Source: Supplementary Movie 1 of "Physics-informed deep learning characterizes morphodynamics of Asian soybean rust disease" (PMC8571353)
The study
The authors image Phakopsora pachyrhizi, the fungus that causes Asian soybean rust, germinating in vitro in a control solution or in several fungicides, and use deep learning and biophysical models to describe how its shape changes over time. Spores of this fungus grow germ tubes.

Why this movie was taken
It is the control condition, DMSO (labelled 0.1 % in the frames), with no fungicide. Most of the study's data are stained snapshots of separate, fixed batches; a few time-lapse videos like this one follow the same individual fungi, to check the inferred model and to motivate a model of tip growth. Spores and germ tubes are unstained and shown together in one greyscale panel; no fluorescent marker is used. Imaged at ×10 on a JuLI Stage recorder at 20 °C, one frame every 3 min, described as 60 min after mixing with the solution. The printed clock runs from 0 to 16 h 00 min. Scale bar 250 µm.

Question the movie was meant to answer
How do individual spores and their germ tubes change in length and shape over time without fungicide?

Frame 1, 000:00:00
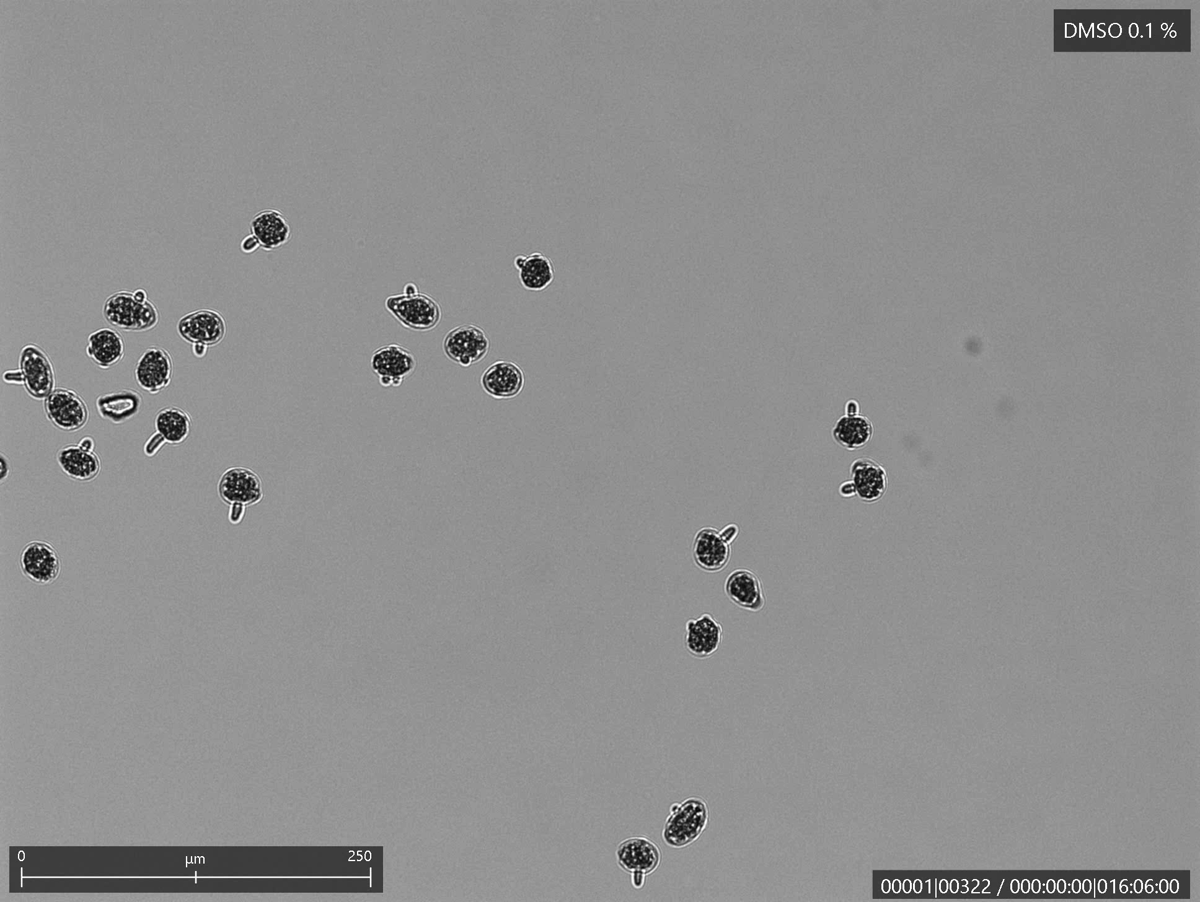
These cells are urediniospores of *Phakopsora pachyrhizi*, an obligate parasite of soybean and other legumes. Each carries its own food, known in rust spores to be largely lipid with some carbohydrate, and its coarse granular interior here fits dense cytoplasm packed with such reserves. Once wetted, a spore takes up water, breaks polarity at one site and pushes out a germ tube. In fungal hyphae generally, turgor drives such a tube forward while vesicles deliver new membrane and wall to the apex, so elongation is confined to the tip. On a leaf the tube would soon form an appressorium and enter an epidermal cell. Here there is only DMSO solution and no host, so the movie tests how far and in what shape a spore can grow on its stores, as a baseline for fungicides.

About an hour after mixing, germination is under way but not synchronous. Many spores bear a single stubby tube, the longest under one spore diameter (roughly 25 µm); others show only a small bud or none. One has two adjacent outgrowths, so more than one site can start. The spore bodies are still full, so little cytoplasm has moved out. One pale, shrunken body among them is probably an empty or dead spore.

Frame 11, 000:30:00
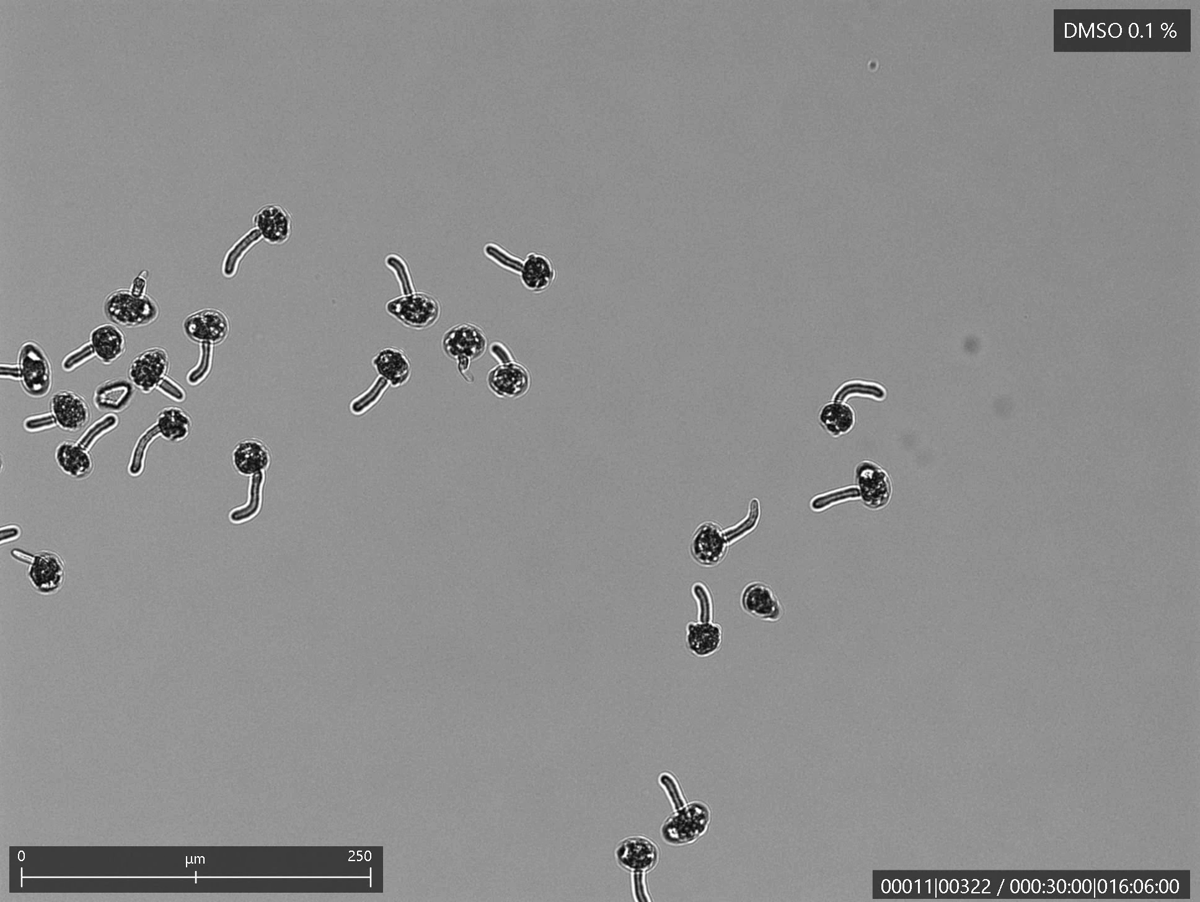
The germ tubes have switched from emergence to sustained tip growth. The longest visible tubes now reach about 40–50 µm, one and a half to two spore diameters, having gained very roughly 1 µm per minute without obvious pauses. They lengthen with nearly constant width, and new bends appear toward the distal ends while the older part near the spore keeps its course. That fits wall insertion at the apex, with curvature probably arising as the growth site shifts slightly off axis.

Latecomers have joined in: a spore with no visible tube at the start sends one out only after about 20 minutes, and one still lacks a clear tube. The spore with two buds now shows one tube, so one site has probably outcompeted the other for vesicles.

Clear patches have opened in several spore bodies, probably vacuoles or coalescing lipid as cytoplasm enters the tubes. A few tips look thin or faint; tilting out of focus could explain this, but damage cannot be excluded.

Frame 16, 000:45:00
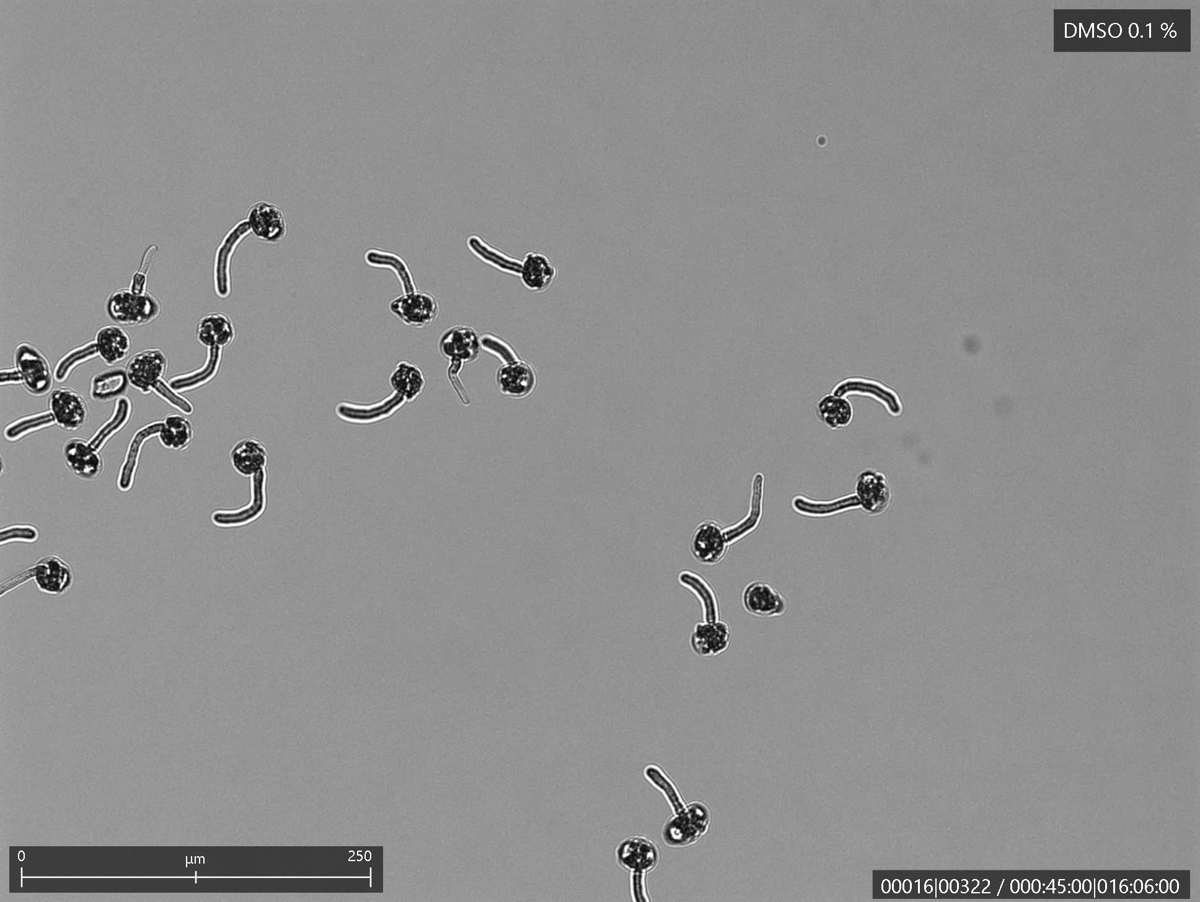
The germ tubes keep elongating at an almost unchanged pace of about 1 µm per minute, and the longest visible ones now reach roughly 55–60 µm, over two spore diameters. Late starters gain nearly as much as early ones, so much of the length difference between neighbours reflects when each germinated. Most tubes gain length at constant width, and gentle bends become arcs as new wall is laid down off-axis. Some spore bodies also shift or turn, probably because loosely held cells are pushed as their tubes extend.

The thin, pale tips I flagged earlier are clearly growing: one has added about 20 µm beyond its dark stub, so injury is now unlikely. Tilting out of focus remains plausible, but a truly narrower, less granular segment is possible.

Several spores show larger clear patches and lumpier contents, consistent with cytoplasm moving into the still-dense tubes while vacuoles or lipid bodies fill the space behind. One spore still lacks a definite tube.

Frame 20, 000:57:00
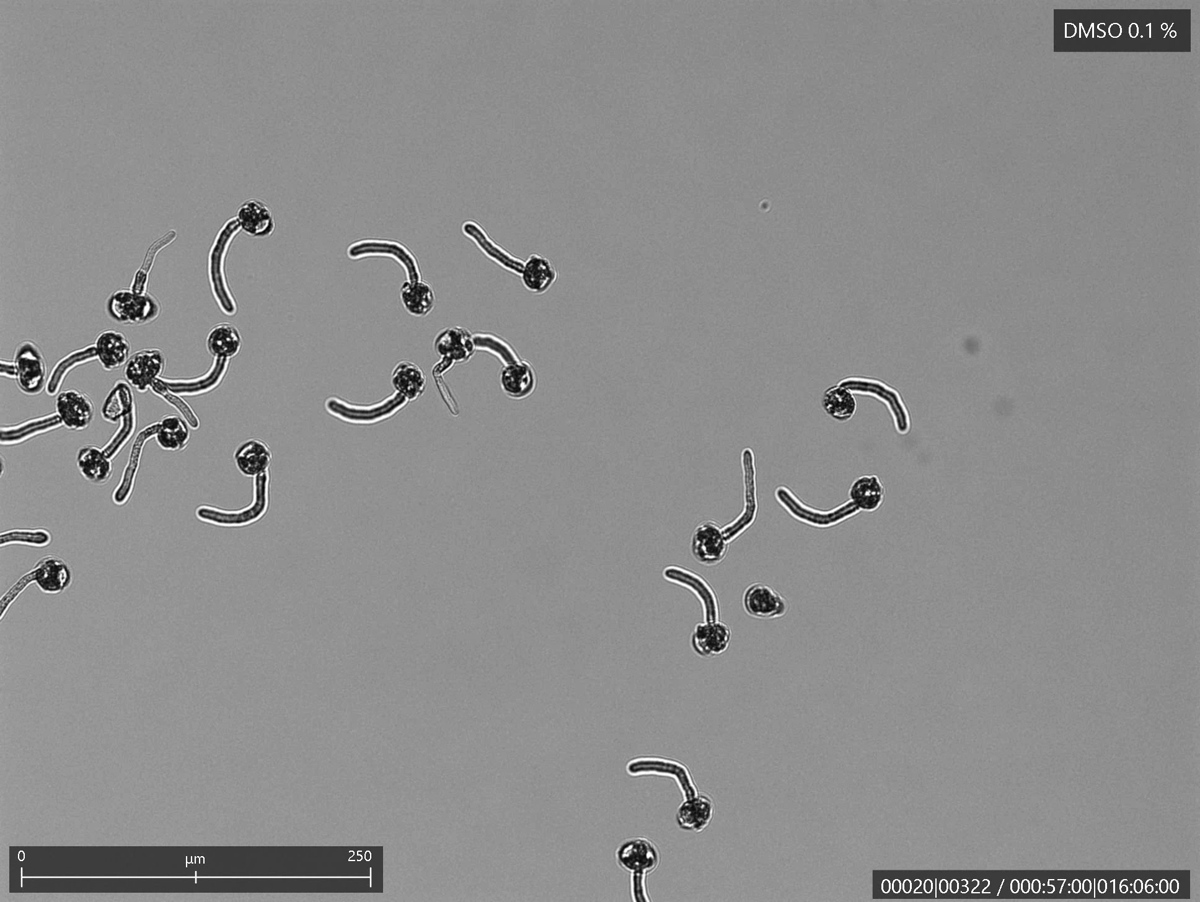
Tip growth continues at about the same pace, roughly 1 µm per minute, so vesicle supply and turgor are not visibly limiting yet. The longest fully visible tubes now reach about 70 µm, close to three spore diameters, and still taper little. New length keeps extending the existing arcs, and one tube has developed a marked sideways turn.

The growing tubes also move loose bodies. One tip meets the pale, shrunken shell, which swings to lie alongside it while the tube keeps advancing, so the shell is probably inert and unattached. Some spores turn from an elongated to a rounder outline, so apparent shrinkage need not mean emptying, and tilt adds error to individual growth rates.

Another tube has become pale and granular along length it had already built. Since established wall is unlikely to thin so quickly, tilt or focus now better explains the pale tubes than a narrower growth form. One spore still lacks a definite tube, perhaps dormant or nonviable.

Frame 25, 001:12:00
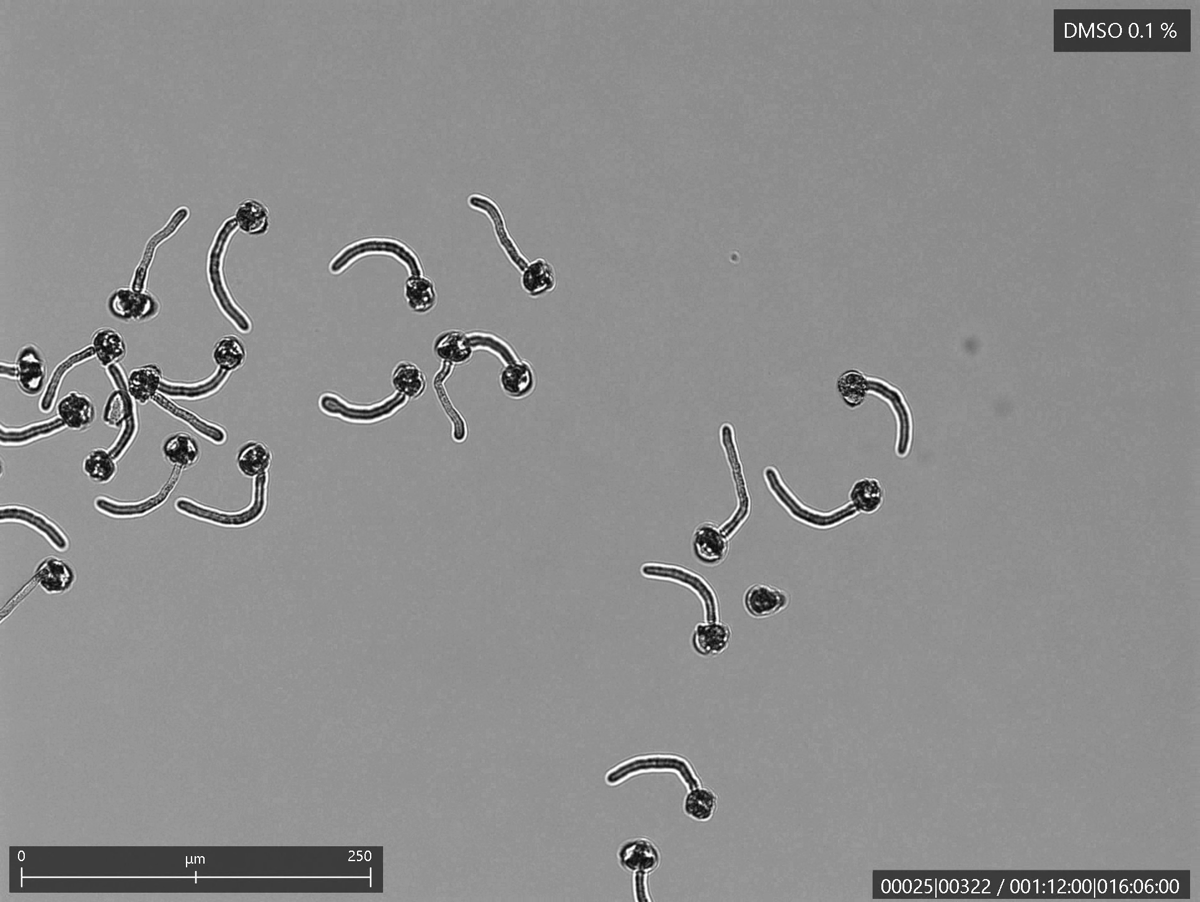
Most germ tubes remain in polarized tip growth at roughly 1 µm per minute, and the longest fully visible ones reach about 85–90 µm. One tube to the right of the crowded group departs from this: it gains only about 6 µm in 15 minutes while its tip rounds into a small bulb. Delivery of membrane and wall has probably spread from a focused apex to a broader area, as at the onset of an appressorium in rust fungi. A temporary slowdown or an upward tilt could look similar, so its fate is open.

The thin, pale tips in three tubes now show normal width and rounded ends, while older stretches stay granular. This strengthens tilt or focus as the explanation and argues against injury.

Contacts multiply: tubes meet neighbouring spores, which hides some tips and makes their growth unreadable, and some loose cells swing or shift. The late spore still has only the blunt projection it has shown since the first frame, so this is probably part of the spore's shape rather than a young tube.

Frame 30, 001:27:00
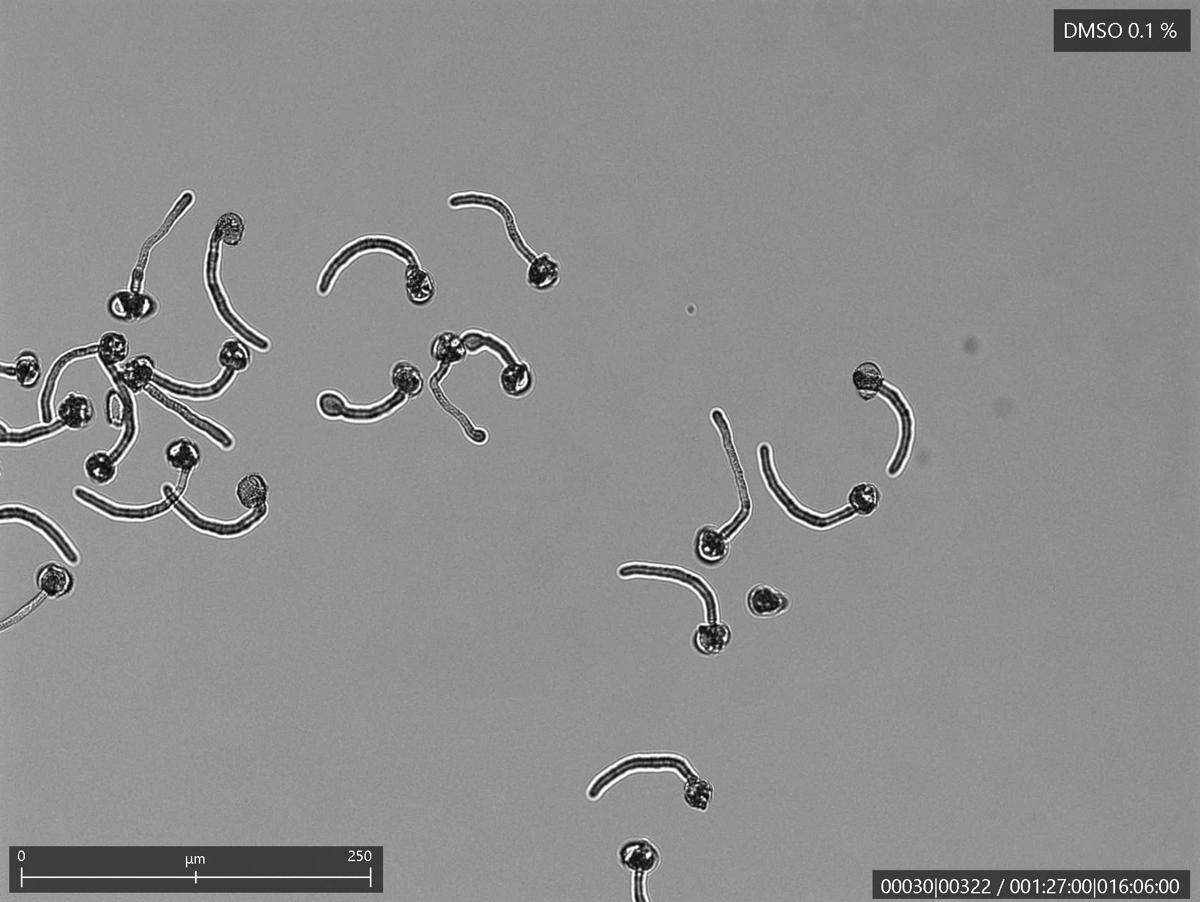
Some germ tubes are switching from polarized extension to tip swelling, probably the start of appressorium formation. The bulbous tip noted earlier has barely advanced but has grown steadily into a clear round head, making a brief slowdown or tilt less likely. In a neighbouring pair, a tip previously hidden against a spore now shows a similar swelling. *P. pachyrhizi* can be induced to form appressoria by contact with artificial surfaces (PMC3431228), so a host is not required; contact with the surface could be the cue here.

Most other tubes still extend at about 1 µm per minute, the longest reaching roughly 100 µm.

Two spore bodies turn pale and granular, one within about 3 minutes, while their tubes stay dark, consistent with contents having moved forward. Both bodies also shift, so rotation or focus may contribute. One of these germlings meets a neighbour's tube and has crossed it about 6 minutes later without pausing, while its own spore swings back along the tube base. Contact with another tube therefore neither blocks growth nor visibly triggers swelling. The late spore remains tubeless.

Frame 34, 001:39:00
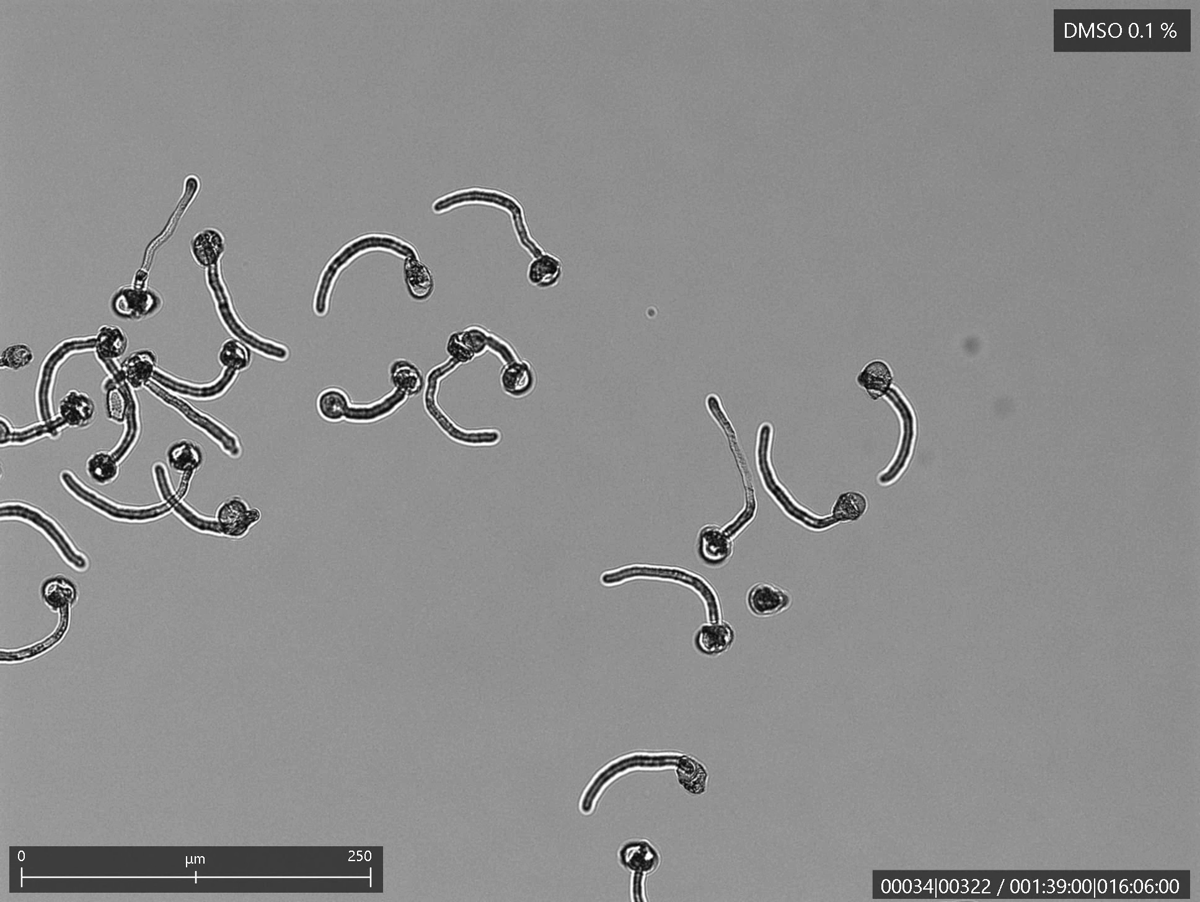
Appressorium formation is advancing in a few germlings while most still extend at about 1 µm per minute, the longest reaching roughly 115 µm. The clearest swollen tip has essentially stopped advancing; it has rounded up and become sharply set off from its tube. That fits a young appressorium, although a septum cannot be resolved. The neighbouring tip against a spore also remains swollen.

At least three more spore bodies, including one at the edge of the field, turn pale and granular while the tubes still in view stay dark. Emptying therefore appears staggered, with cytoplasm probably following the growing tip as vacuoles fill behind. Most of these bodies also shift, so rotation may add to the change.

The slender pale tube beside the swollen pair now looks dark and normally wide and has bent as it grew, which again favours tilt over thinning. In the crowded group another tip meets and crosses a neighbour's tube and keeps growing. The late spore is unchanged.

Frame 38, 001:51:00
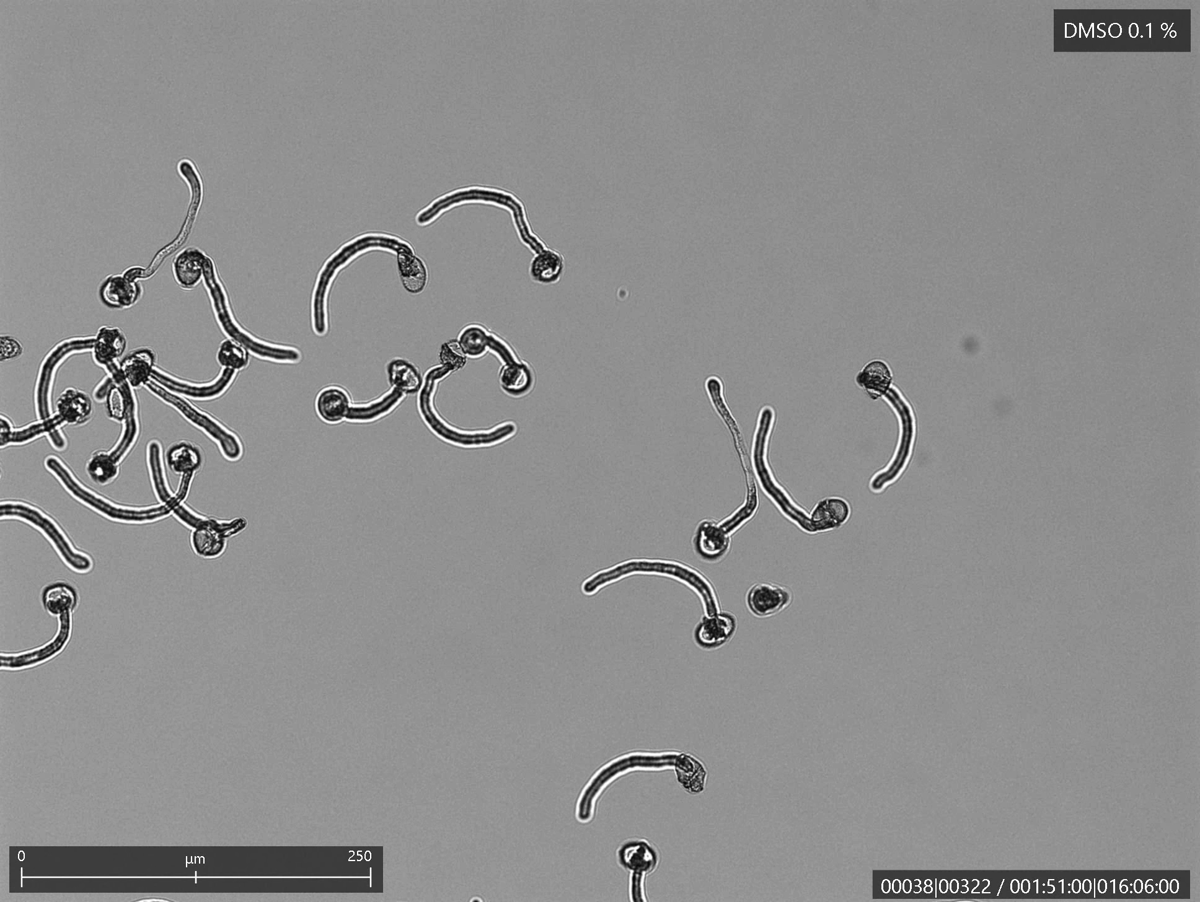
Appressorium formation is spreading. A third germ tube, a straight one in the crowded group, has almost stopped advancing while its tip rounds steadily into a bulb, so its growth zone has probably broadened as in the first germling; at the edge of the field another rounded tip is partly in view. The swollen tip beside a neighbouring spore is now exposed as a distinct round head because that spore has moved aside, confirming a real swelling. Heads at the ends of both shorter and longer tubes suggest that length alone does not set the switch.

Many tubes still gain about 1 µm per minute, the longest reaching roughly 125 µm, but a few, including the right-hand one, gain only about half that, perhaps a prelude to swelling.

Several spore bodies clear further. In one, the far end becomes transparent while granular material remains near the tube base, supporting cytoplasm withdrawal toward the tube rather than rotation alone. Another pale spore swings over its own tube, so that only the sharply bent tube base sticks out beside it. The late spore is unchanged.

